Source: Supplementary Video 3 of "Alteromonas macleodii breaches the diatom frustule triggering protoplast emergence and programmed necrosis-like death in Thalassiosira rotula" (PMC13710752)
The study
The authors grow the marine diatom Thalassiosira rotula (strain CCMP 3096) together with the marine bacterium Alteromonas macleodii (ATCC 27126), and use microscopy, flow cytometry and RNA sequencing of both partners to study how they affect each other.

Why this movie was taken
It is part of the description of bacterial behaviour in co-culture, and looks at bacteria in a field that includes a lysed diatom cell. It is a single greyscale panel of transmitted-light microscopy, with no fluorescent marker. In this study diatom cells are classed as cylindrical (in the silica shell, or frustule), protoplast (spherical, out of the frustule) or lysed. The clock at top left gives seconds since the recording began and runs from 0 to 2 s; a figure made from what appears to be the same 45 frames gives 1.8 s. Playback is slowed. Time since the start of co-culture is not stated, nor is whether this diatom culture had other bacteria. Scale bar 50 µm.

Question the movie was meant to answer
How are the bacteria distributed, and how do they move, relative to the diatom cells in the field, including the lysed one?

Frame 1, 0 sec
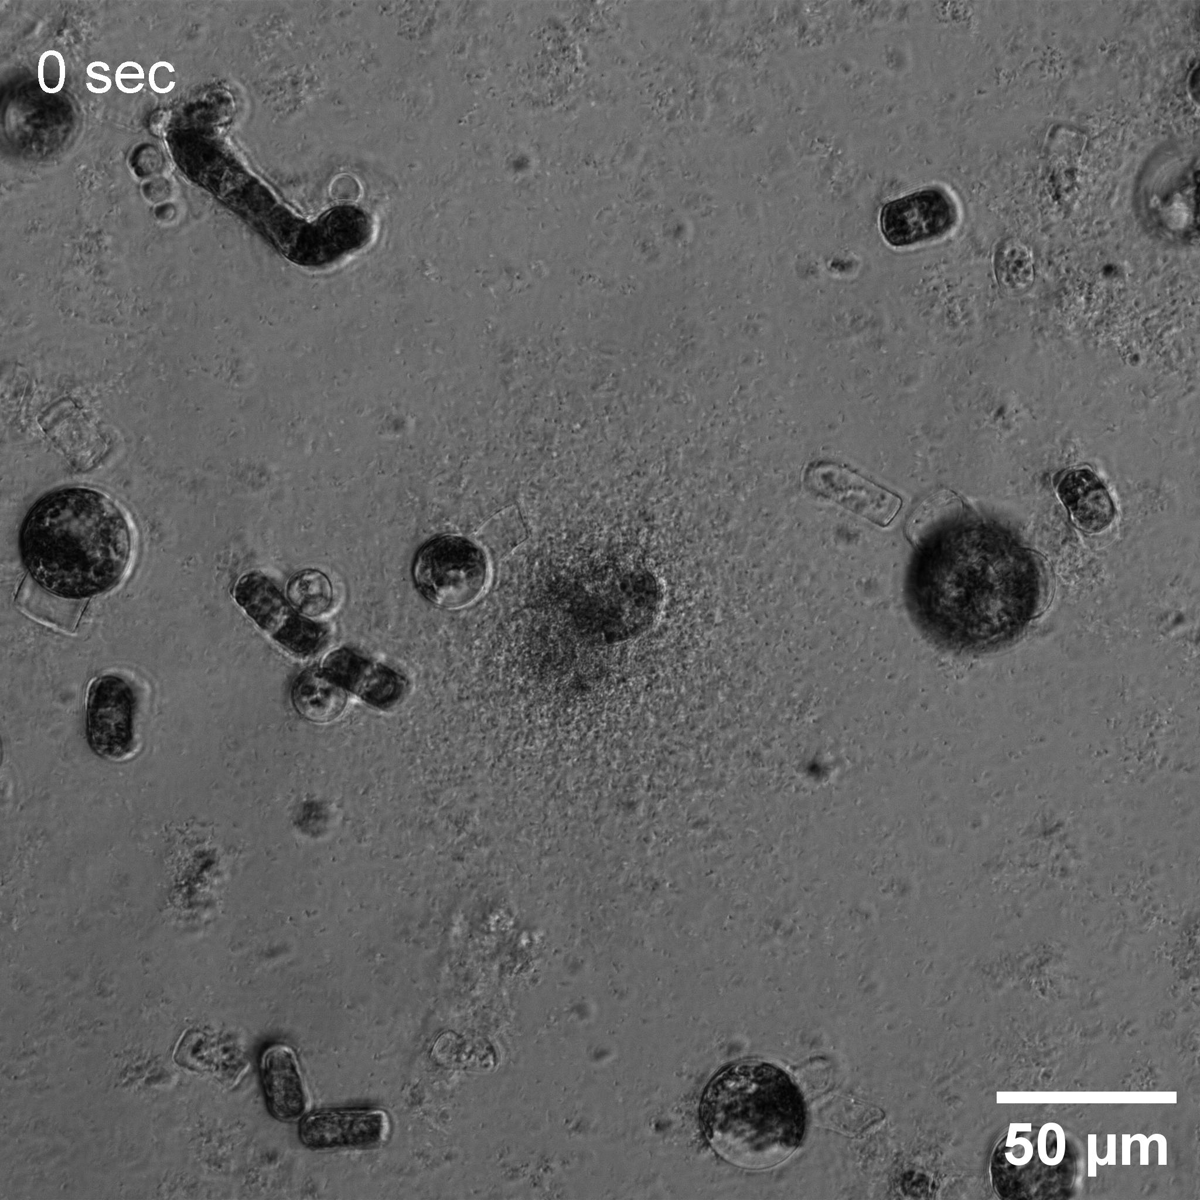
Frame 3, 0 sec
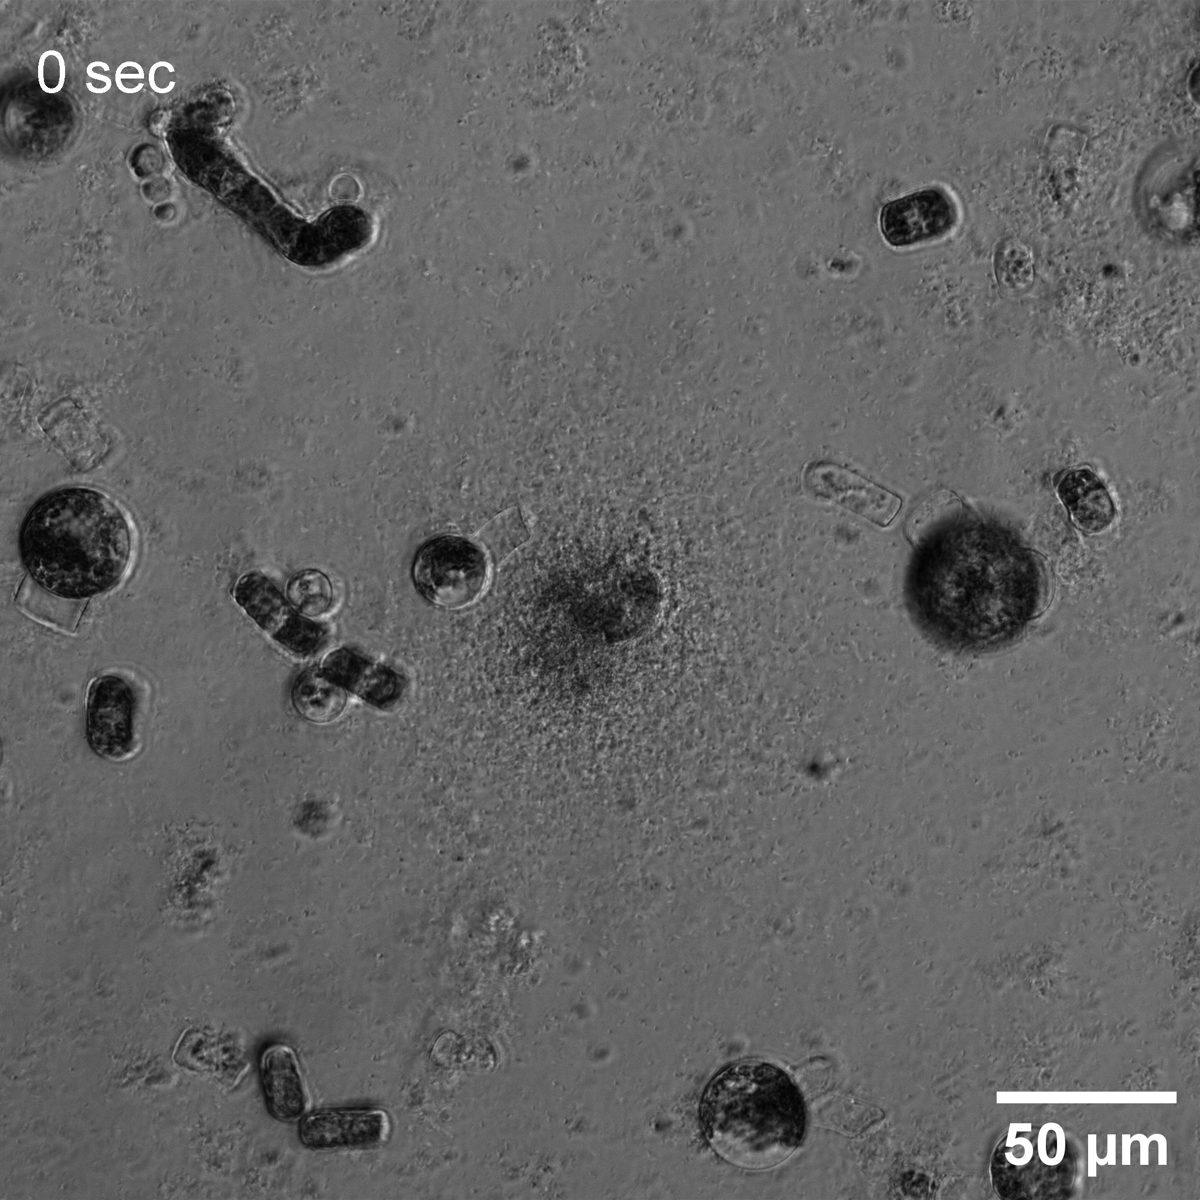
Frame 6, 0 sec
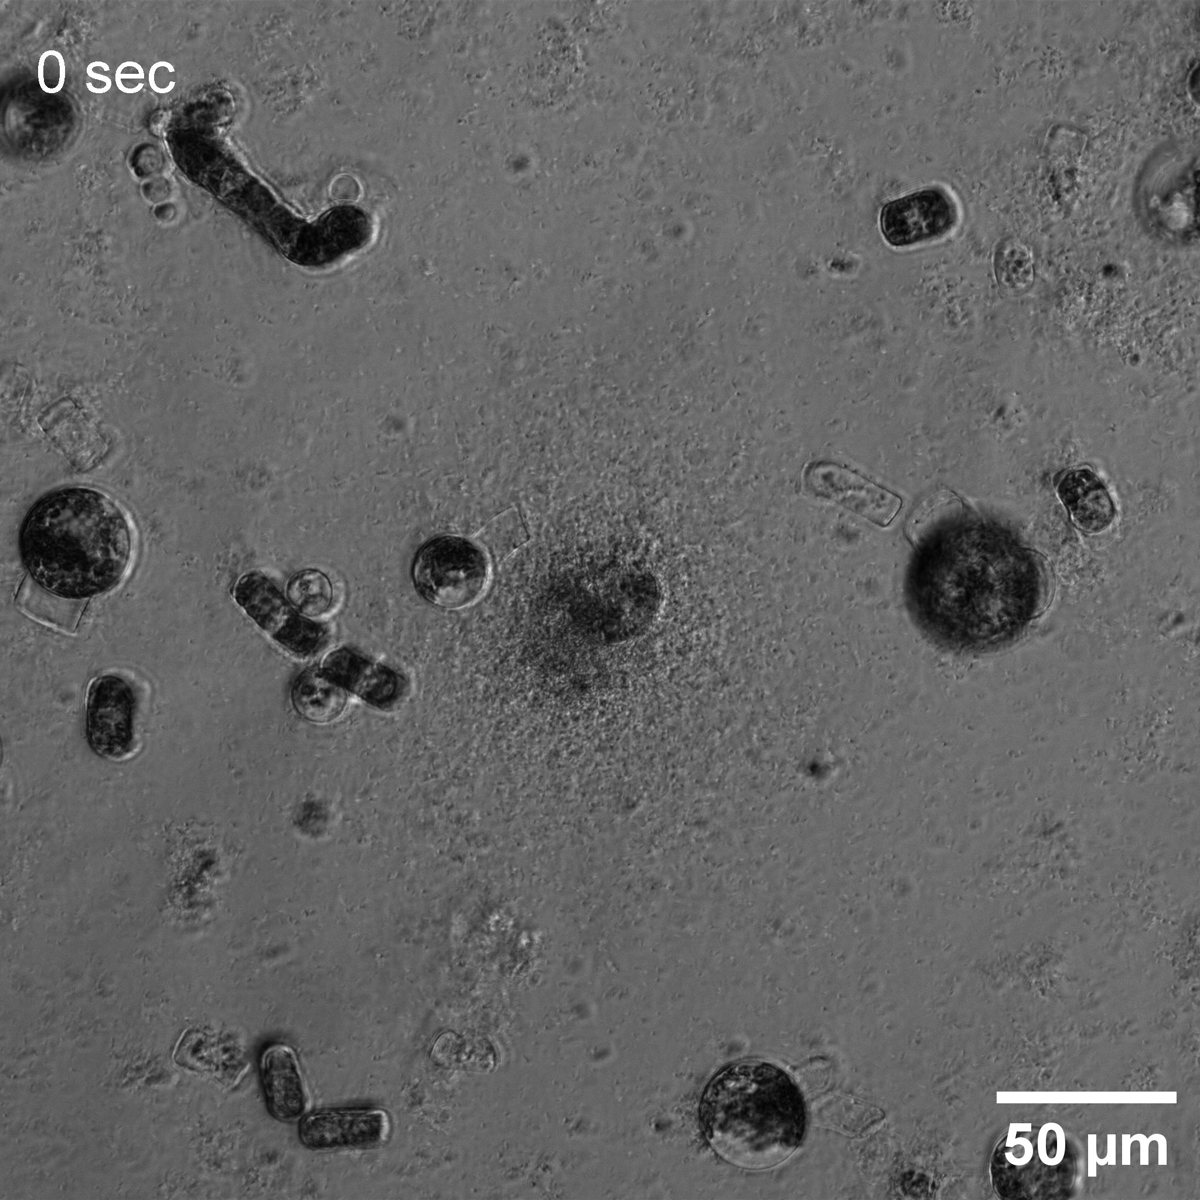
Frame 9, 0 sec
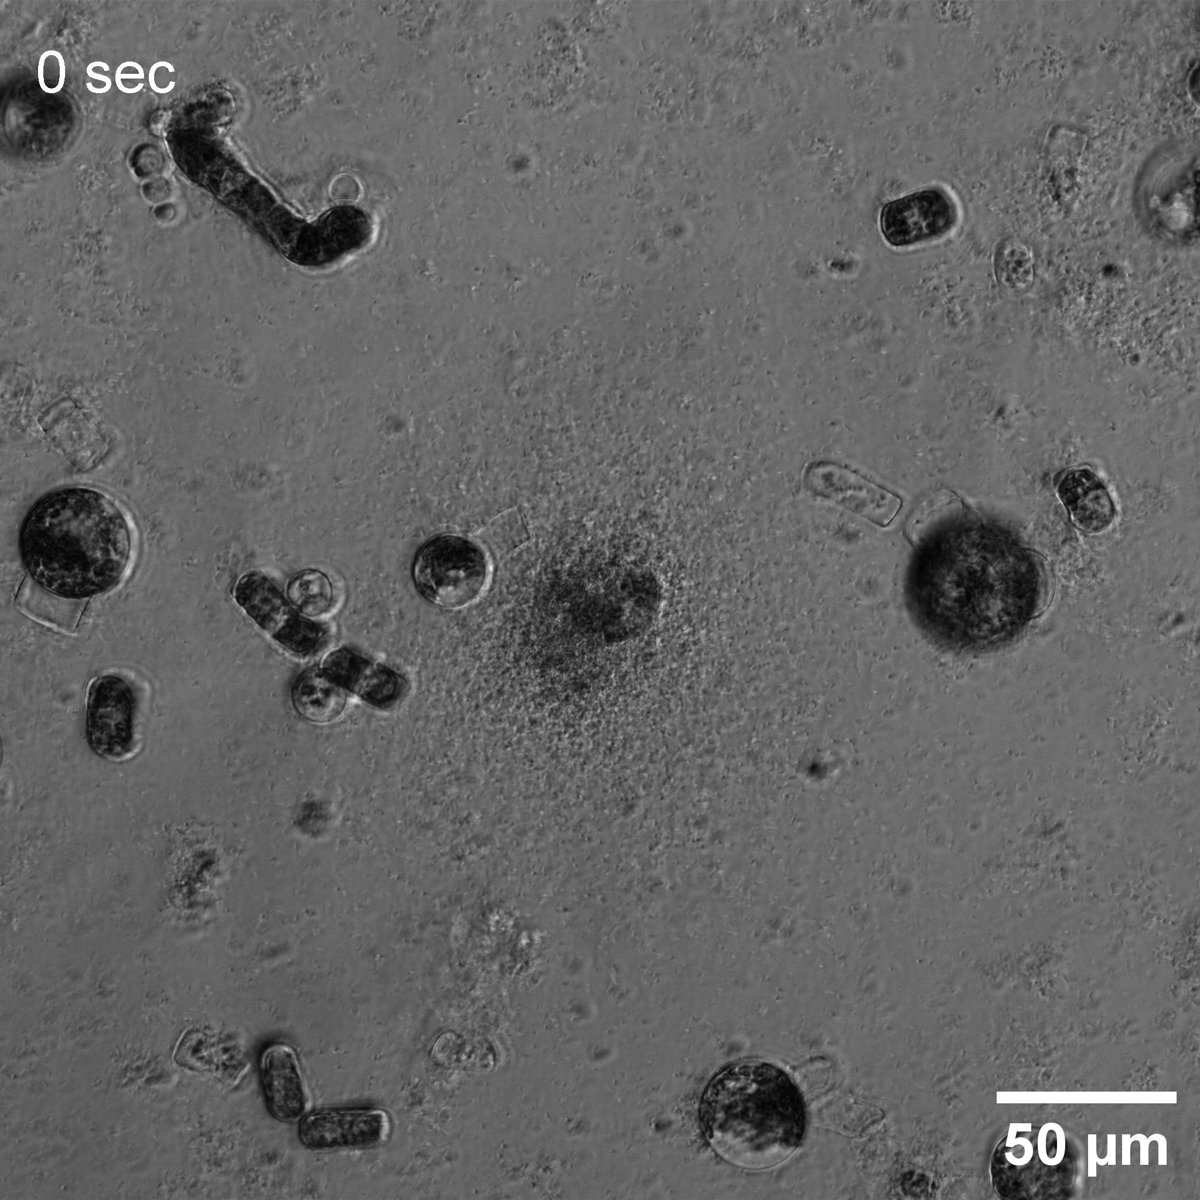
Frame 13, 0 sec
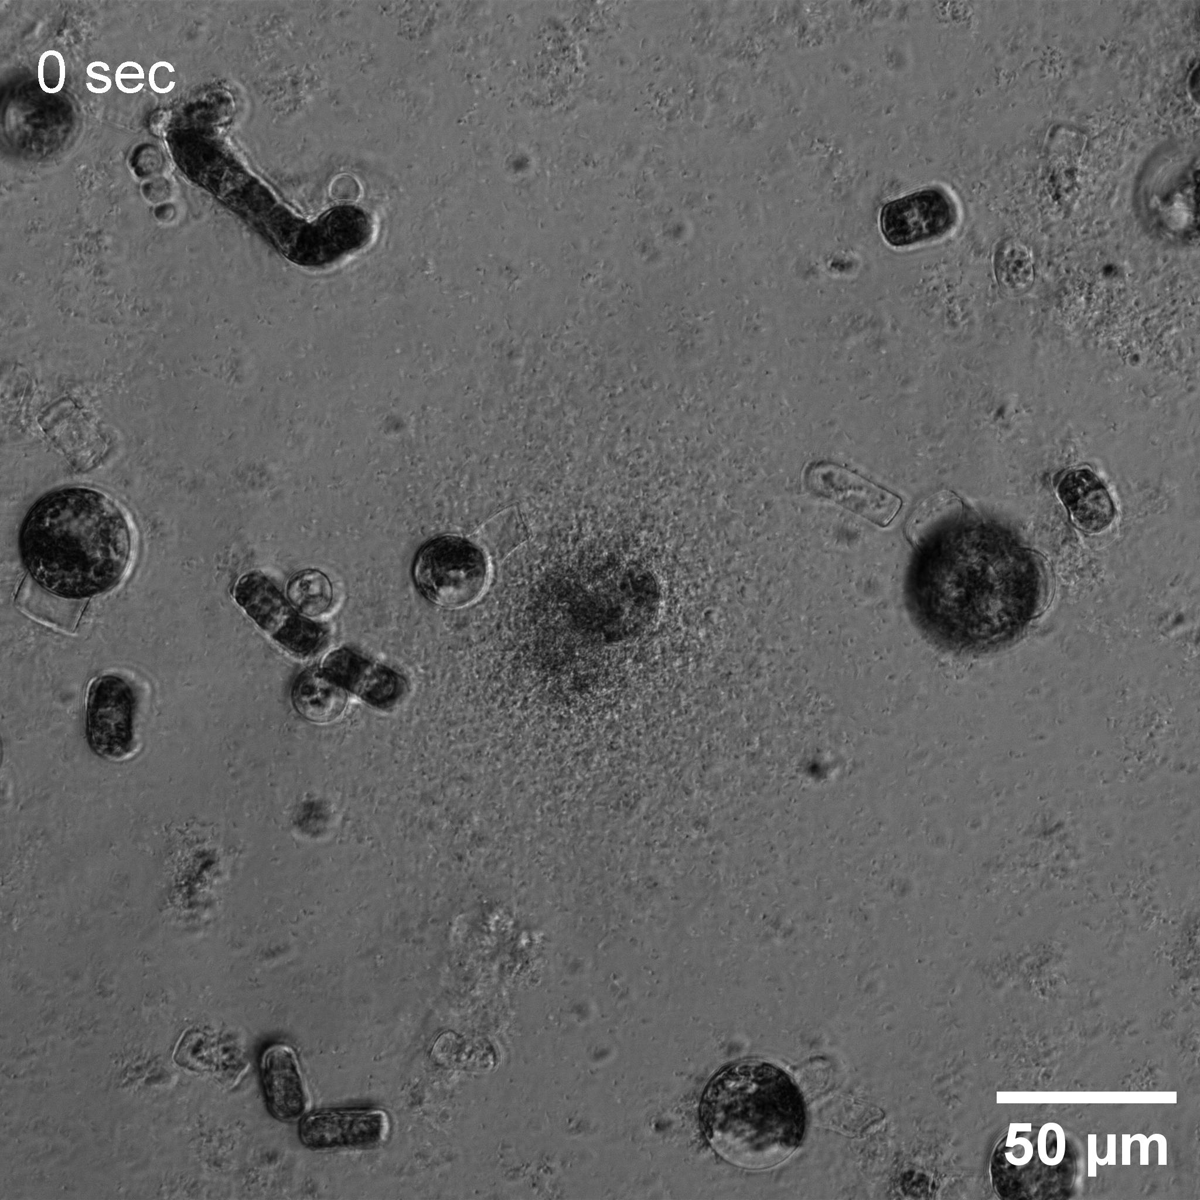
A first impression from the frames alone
One lysed diatom holds a dense, fast-moving, steady bacterial crowd that no other cell state has. Frames: the fine grain around the broken cell reshuffles between frames, while its envelope stays about the same to the end. Intact cylinders, protoplasts and emptied frustules have no comparable halo. Inference: loss of the cell boundary, not exit from the frustule, releases the attractant, and arrivals roughly balance departures through chemotaxis toward a continuing leak. Only one lysed cell is present, and neither arrival nor lysis was recorded.

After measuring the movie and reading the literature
Bacteria swarm around one burst diatom
Swimming bacteria crowd within about 100 µm of the one burst diatom in view and around none of 13 other cells or cell groups; farther out, tracked swimmers head inward more than outward, so the crowd may still have been growing, although the 1.8-second film cannot show how long it lasts.

The tests that would settle cause and duration (labelled bacteria, a non-chemotactic mutant, filming through lysis and dispersal) are not in this material. What follows rests on one lysed cell filmed for 1.8 s and three lyses filmed every 20 minutes.

When a diatom bursts it spills dissolved food, and swimming marine bacteria are expected to gather. The reader saw a crowd around one lysed Thalassiosira rotula and none around other cells. That is there: 1 of 1 lysed cell and 0 of 13 other cells or groups. Pixel fluctuation, a measure of moving bacteria, peaks 20-30 µm from the broken cell at about fifty times the far-field level and fades by about 110 µm; around the others it stays near what their distance predicts, the largest excess being 1.66-fold. The grain reshuffles within a frame or two, too quickly for visible passive particles (inference), and swimmers leave trails outside. The halo stays constant through the movie.

The explanation needs narrowing. The film is too short to show that arrivals balance departures. Tracks beyond 110 µm run inward 64 to 30; reversing frame order flips the sign, and shuffling removes nearly all tracks. The bias survives resampling by location and six tracking settings. Against it, five of six settings show no bias at 90-110 µm, and the tracks do not pinpoint the lysed cell as their goal. The estimated inward excess would enlarge the crowd by about 0.1% during the movie (inference), so a steady look and continuing recruitment are compatible. Return flow out of the focal plane is not excluded.

Video 1 offers a partial test over time. After one of three lyses a fine-grained cloud spreads across the field, strongest near the burst cell, in one frame only. Two other lyses show only a weak texture rise and no visible cloud. Protoplasts stood outside their shells for hours without one. This fits a brief pulse that must be caught soon after lysis, but it also fits some lyses drawing no crowd, and in a single still the grains could be debris. Loss of the cell boundary as the trigger is therefore plausible, not demonstrated; a continuing leak is untested.

The source paper already presents the main point. The Fig. 4d caption describes bacteria swarming around a lysing cell with the same fluctuation map, and the text calls it chemotaxis; the image itself was not available. Supplementary Fig. 3 measures attraction to exudates, not lysates. I found no duration, track direction or mention of the Video 1 cloud in what I read. Other Alteromonas crowd on living or degraded diatoms, and lysis pulses are an established idea. The finding is real and largely reported; the inward bias and possible short lifetime are modest additions.

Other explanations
1. Brownian released debris: about 7% for most of the Video 3 halo (needs D about 7-11 µm2/s, over ten times a 1 µm particle; inference). For the single Video 1 still, about 30%, since motion is unseen.
2. Speed change or trapping without directional sensing, 12%: could raise density; inward bias argues against, but the bias is lost at 90-110 µm.
3. Local growth on the remnant, 5%: free swimming and the inward bias argue against.
4. Drift, flow, compression or repeated frames, under 2%.
5. Lasting crowd with balanced traffic: not excluded for this cell. The rim bias speaks against it; the unbiased 90-110 µm band speaks for it.

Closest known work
Nearest: PMC13710752 (source, opened in passages): same crowd, movie and chemotactic reading. Left as new: the matched-distance comparison with 13 other cells or groups, the rim inward bias, and the one-frame cloud in Video 1.
PMC10653928 (opened in passages): Alteromonas L15 accumulates on single T. pseudonana within about 10-15 min; attached crowd, not a free-swimming halo at a lysed cell.
PMC13059764 (opened in passages): another A. macleodii strain clusters around diatom debris by day 8; slow aggregation.
PMC12423644 (opened in passages): simulated response to pulses such as lysing algae; theory.
PMC13763866 (opened in passages): Vibrio tracking artificial pulses mimicking lysis; cites Blackburn 1998 and Smriga 2016.
PMC4760798 (Smriga 2016): tried, not available. From memory it and Blackburn 1998 describe short-lived clusters at lysing cells; unverified lead.

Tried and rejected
Differential dynamic microscopy exponents: too noisy at 25 frames/s; only the size of tau used. First track pass gave undefined radial means, redone in a check. Direction at 75-110 µm rejected because shuffled frames link too often. Ring texture differences around Video 1 cells showed no rise after lysis and were dominated by the cells' own movement; quiet-area texture used instead. Locating the source from track convergence gave a broad optimum off the lysed cell. Not possible here: Fig. 4d image, mutant, label, filming before or after 1.8 s.

